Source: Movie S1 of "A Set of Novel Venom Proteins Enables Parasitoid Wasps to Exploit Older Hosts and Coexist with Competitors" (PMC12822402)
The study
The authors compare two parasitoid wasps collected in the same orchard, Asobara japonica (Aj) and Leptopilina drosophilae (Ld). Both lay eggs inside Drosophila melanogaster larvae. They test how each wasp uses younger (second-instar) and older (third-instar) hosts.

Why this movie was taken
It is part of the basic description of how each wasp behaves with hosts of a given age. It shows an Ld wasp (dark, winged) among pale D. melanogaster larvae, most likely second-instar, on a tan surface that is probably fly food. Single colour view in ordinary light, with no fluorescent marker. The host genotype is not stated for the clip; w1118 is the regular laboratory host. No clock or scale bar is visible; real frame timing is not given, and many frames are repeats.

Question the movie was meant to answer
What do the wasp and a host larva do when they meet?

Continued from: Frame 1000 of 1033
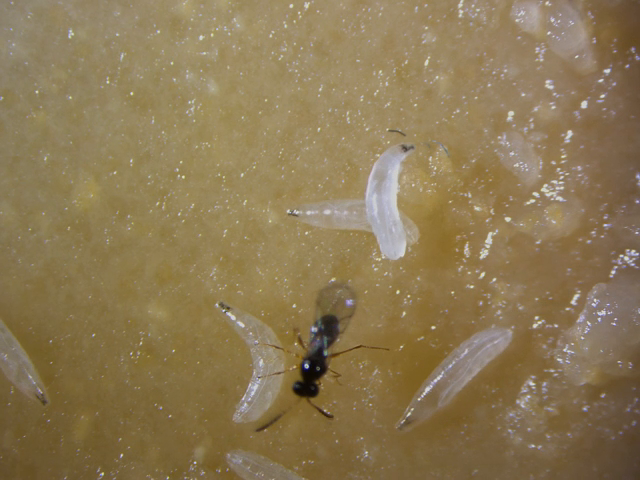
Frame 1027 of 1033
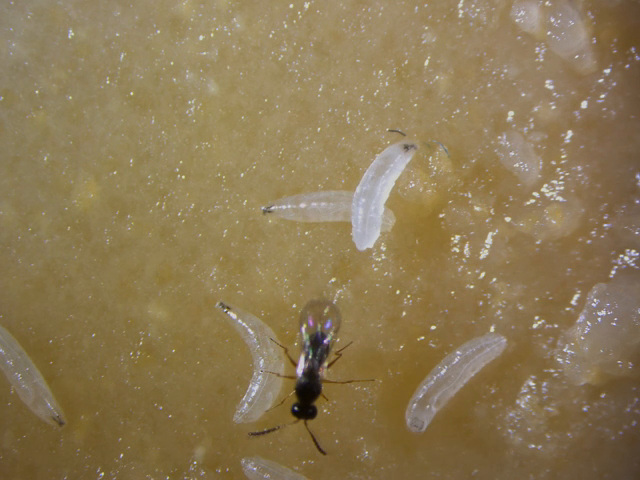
The wasp probably completes her disengagement and returns to walking. She sets her near-side hind foot down by the host's flank, steps forward along the larva toward its tail and folds her far-side hind leg, with her abdomen staying beneath the wings. Her legs can now be followed separately on both sides and no extra strand reaches the host, which supports the earlier reading of that strand as an ovipositor, now withdrawn. Her antennae first draw in, then spread beyond the host's tail and ahead, so she is probably sampling the surroundings again. Her feet remain on or beside the larva, so she has not left it.

The host keeps its C-shape almost unchanged, while one neighbour crawls forward and another pulls in and blunts its head. Persistent stillness without a visible tether strengthens temporary slowing, perhaps by venom, over restraint alone, although a pause remains possible. Prolonged attachment makes egg laying likely, but only finding an egg inside the host would confirm it.

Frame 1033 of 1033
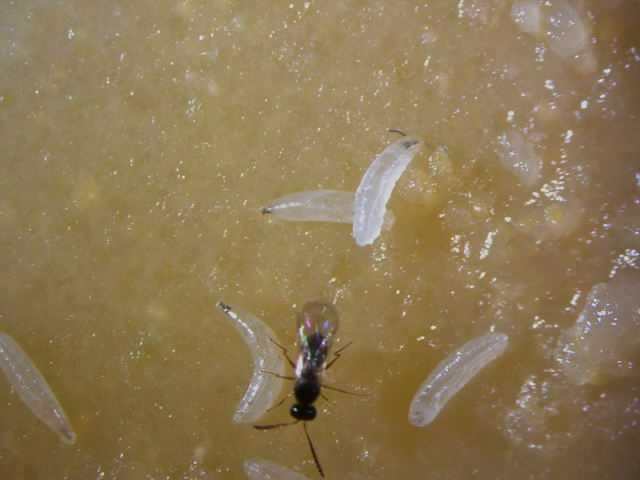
The wasp begins another step after her probable withdrawal, but the clip ends before she leaves the host. Her far-side middle leg blurs and swings toward her head, while her body shifts slightly and her three near-side feet stay on or beside the larva. One antenna straightens ahead and the other tilts slightly past the host's tail, which fits sampling the path ahead as she prepares to walk. Her abdomen stays in line and no strand returns, so a renewed attack is not evident.

The host keeps its C-shape without measurable head or tail movement, while one neighbour crawls forward and another extends its head. That contrast still fits temporary slowing, perhaps by venom, but the clip stops too soon to see recovery or exclude a pause.

Overall, the movie shows prolonged contact, probable ovipositor use and release, and a host that first bends and attempts to crawl, then falls quiet without rolling. Egg deposition remains likely but unproven.

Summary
A parasitoid wasp must find, test and hold a living host long enough to place an egg in its body cavity, while the host can bend, roll or crawl away. The real frame interval is unknown, so times are frame numbers. From frame 1 to about 55 the wasp explores the larva with her antennae and feet. A thin shaft, very probably her ovipositor, appears at about frame 57 as her abdomen starts to bend, and reaches the host's flank by 73, about a third of the way back from its head. It then links her to that part of the flank until about frame 991, through a raised stance (286), the release of her hind foot (295) and a lowering of her abdomen (by 394). She is almost fixed from about 560 to 950. The larva stretches, backs and casts its head (73–300), tries to crawl around the held part of its body (394–727), then quietens (856) and all but stops (907 onward). She pivots at about 980, the shaft is gone by 995, and she is stepping along the larva by 1027–1033. The host stays bowed and nearly motionless while its neighbours crawl. It never rolls.

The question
The movie answers most of this. The wasp inspects the larva briefly, inserts what is very probably her ovipositor early (by about frame 73), keeps it there for about 920 of the 1033 frames and then withdraws it (991–995). The larva responds with head casts, backing and bending (73–300), then incomplete crawling movements that gain no ground (394–727). It is quieter by frame 856, almost still from 907 and unchanged at 1033, without a visible escape roll. The clip fits the authors' description of a successful oviposition in a second-instar larva, but cuticle entry and egg transfer are hidden here, so the frames alone do not prove an egg was laid. The clip starts after contact and ends before they part, so it misses the approach and any recovery. A single pair cannot show what is typical for this host age.

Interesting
1. The host stays still after the shaft is gone: its mouth hooks move by less than 1% of its body length between frames 1000 and 1033. This could mean temporary slowing by venom, but her feet still touch it and a pause is possible. Confidence is low to moderate. Larvae could be filmed for minutes after release and compared with larvae held mechanically or injected with venom.

2. The host never rolls despite the long attachment, whereas in the companion clip of this wasp species an older larva curls, rolls and breaks free. Host age is one explanation. Attack site is another: under attack by the related L. boulardi, rolling is commonest when the middle segments are struck, and backing and writhing when the front is struck (PMC3808285). Here the shaft meets the body about a third of the way back, and the host backs and bends. The sting may also fall below the threshold of its pain-sensing neurons, or restraint or venom may suppress the roll. The absence is clear, the cause unknown. Comparing both ages at matched attack sites, with calcium imaging of these neurons, could separate these.

3. The shaft stays at the same place on the host, about 31–37% of the way from head to tail at frames 87, 233 and 949, while both animals shift and it bends into an arc. This points to one lasting insertion rather than repeated stabs. In L. boulardi a hook-like clip on the ovipositor is thought to hold a struggling larva (PMC3808285), and something similar could hold this one. Confidence is high for the lasting link and low for the clip. Side-view, high-magnification filming and freezing pairs mid-attack for electron microscopy would show the contact.

